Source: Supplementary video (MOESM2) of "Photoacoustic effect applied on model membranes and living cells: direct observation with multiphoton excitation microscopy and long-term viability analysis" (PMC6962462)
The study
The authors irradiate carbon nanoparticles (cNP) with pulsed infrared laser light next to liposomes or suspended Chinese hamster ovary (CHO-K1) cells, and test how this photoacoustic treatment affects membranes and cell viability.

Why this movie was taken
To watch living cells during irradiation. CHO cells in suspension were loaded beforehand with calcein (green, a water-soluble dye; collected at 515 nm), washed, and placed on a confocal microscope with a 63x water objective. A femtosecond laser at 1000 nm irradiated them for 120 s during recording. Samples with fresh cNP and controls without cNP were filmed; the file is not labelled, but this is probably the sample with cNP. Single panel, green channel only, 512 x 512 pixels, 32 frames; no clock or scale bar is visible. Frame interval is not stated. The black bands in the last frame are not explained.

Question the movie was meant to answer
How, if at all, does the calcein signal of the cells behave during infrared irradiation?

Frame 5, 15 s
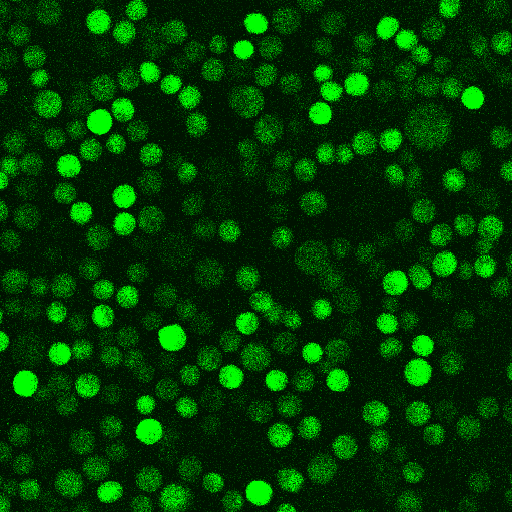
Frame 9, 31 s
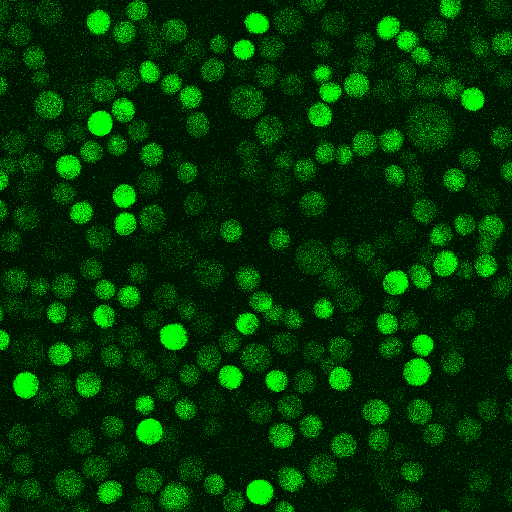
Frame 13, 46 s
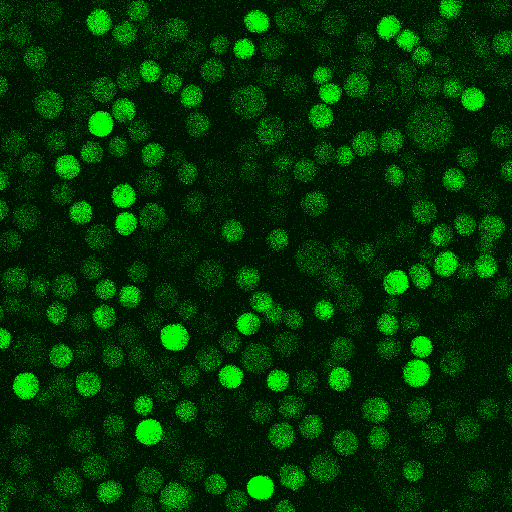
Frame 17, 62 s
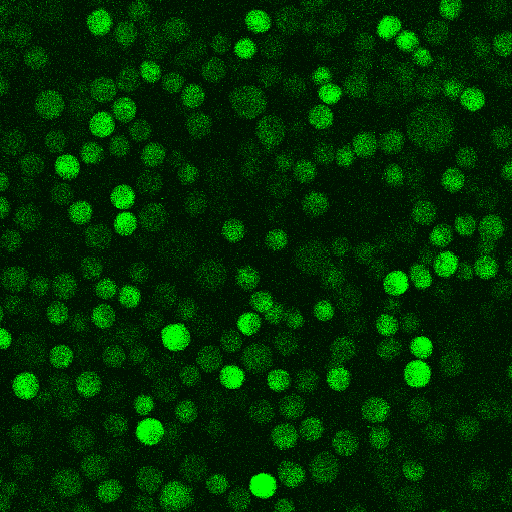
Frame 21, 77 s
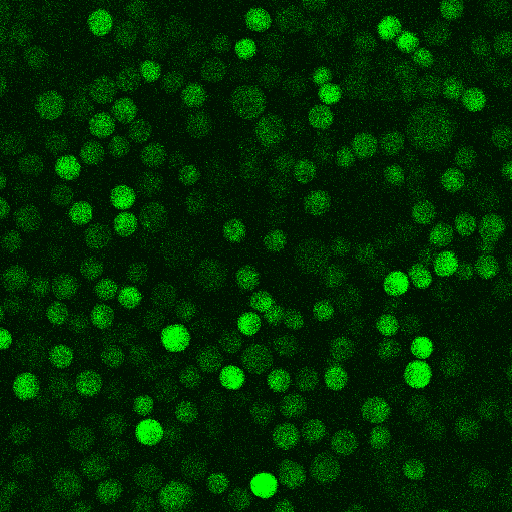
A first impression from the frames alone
Cells swell as they dim, then hold a larger size without bursting. By the note measurements, initially unsaturated cells widen by about 6-7% at 46 s, 10% at 77 s and 11-12% at 108 s, while the best retainers barely widen. An 11% wider sphere has about 23% more surface. A lipid bilayer itself tears after only a few per cent of stretch, so the added area would have to come from folds, microvilli or added membrane. Swelling nearly levels off from about 77 s although dye keeps escaping. Inference: colloid-osmotic water entry drawing on a membrane reserve, with the cortex or leakage of osmolytes limiting it. Flattening onto the glass could mimic the widening.

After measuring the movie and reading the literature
Leaky cells widen about 11% while dimming
In one movie of hamster cells lasered with carbon nanoparticles, 67 of 86 cells that could be measured throughout grew more than 5% wider while losing green dye, against 11 of 123 cells in the movie without particles.

What cannot be tested comes first: the movie has no depth, no osmotic block and no second treated recording. Widening is seen; volume, cause and membrane source are inferred.

In the carbon-nanoparticle movie (identified by Fig 5A), 67 of 86 cells measurable throughout widened by more than 5%, against 11 of 123 in the no-particle movie. Threshold-free disk fits gave 6% at about 46 s, 9% at 77 s and 12% at 108 s, while brightness fell to 38%; the control changed by -1%. The first reader's numbers hold.

Dimming does not create this. Thinning photons to one fifth leaves the radius unchanged, and a deliberate 10% enlargement is read as 10.8%. Normalised profiles expand about 11% at every level.

The widening follows each cell's leak, with caveats. My first correlation (-0.68) was partly a fitting effect, because the control showed -0.45. With raw intensity and separate frames it is -0.63 in the treated movie and zero in the control; fit-free profiles widen 16%, 10% and 7% from leakiest to least leaky third. Admitting cells that go nearly dark keeps the median but weakens the correlation to -0.28: only 4 of 11 cells keeping under a quarter of their signal measure wider, though fits there are poor. Good unsaturated retainers are few: 5 of 15 keeping 70-85% still widened.

The likeliest biology is colloid-osmotic swelling, known in electrically permeabilised cells, where sucrose blocks it, and proposed for nystatin-treated CHO cells. Flattening remains possible. If isotropic, volume rises about 37% and smooth-sphere area 24%; folds could supply that, but no membrane is imaged.

Two parts of the claim are corrected. Cells do not clearly hold a final size: growth slows with dye loss but is still positive late. And not all stay intact by this measure: 9 of 152 end below a tenth of their signal and 15 lose at least half within four frames, none of 141 in the control. Whether these lysed is unknown.

The paper reads the fading as release and plots only mean intensity; I found no mention of cell size, and the supplement text has none. If swelling is isotropic, a quarter to a half of the log dimming per cell is dilution. The nearest nanoparticle-laser study, gold on adherent cells, mostly saw shrinkage. What remains new is a modest, single-movie instance of a known response.

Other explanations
1. Fit or dimming bias: ruled out for the mean by photon thinning and zoom control and by fit-free profiles. Fit covariance did inflate the radius-amplitude correlation (control -0.45), but it vanishes with raw intensity (control 0.00). ~2%.
2. Focus drift toward equators: should not grade with leak (thirds 1.163/1.098/1.069), and shows no clear spatial trend in radius (rho -0.03, -0.20); retained amplitude does vary across x (rho 0.32, p=0.003). Leak-dependent vertical movement is untested. ~5%.
3. Flattening on the glass at constant volume: not testable without z. Unlikely for suspended cells that drift a median 3.2 px. ~10%.
4. Dye halo or blebs: edge gets no wider (-0.39 px) and all contours scale alike. ~2%.
5. Mild hypotonicity from the aqueous cNP stock (0.4 mg/ml stock, 40 ug/ml final; mixing volumes for this movie not given): not expected to grade with leak or to begin with irradiation; may contribute. ~5% as main cause.
6. Change of image scale: ruled out, positions scale by 0.993 and 0.999.
Touching-neighbour spacing could not decide: for gaps of 4-10 px it grew 0.84 px (93 pairs), less than the 2.54 px that rigid contact would give, but these cells are not touching.

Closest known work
Nearest mechanism, PMC3720895 (opened): U937 cells permeabilised by nanosecond electric pulses swell colloid-osmotically and sucrose blocks it. Same response; different insult and cell line, followed over 1-2 h to rupture.
PMC5082891 (opened): nystatin-treated CHO cells swell (mean maximal volume increase 2.9), bleb and lose calcein, attributed to tension pores. Same cell type and dye; chemical pore; calcein lost from ~40 min.
Nearest method, PMC4409398 (opened): gold-nanoparticle laser perforation by holography for 60 s; phase volume and area mostly fell, no fast volume increase. Opposite sign; adherent canine cells, single short exposure.
PMC8727414 (opened at keywords): cell and nuclear size decreased after vapor-nanobubble photoporation.
PMC9227360 (opened at keywords): IR femtosecond permeabilisation of CHO cells; no swelling passage found.
PMC3039094 (Nesin 2011): not available to open.
Left as new: widening graded with each cell's dye loss during carbon-nanoparticle irradiation of suspended cells, in one movie.

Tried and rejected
Fitted radius vs fitted amplitude as the coupling test: the control gave -0.45, so it was replaced by raw intensity on disjoint frames. Loose cell selection: same median, weaker coupling (-0.28), with poor fits on nearly dark cells. Touching-cell spacing: too few touching pairs. Saturated cells as retainer control: clipped. 'Swelling levels off while dye keeps escaping': volume gain per log dye loss falls only from 0.37 to 0.27, late growth still positive. 'Without bursting': 15 of 152 lose at least half their dye within four frames.

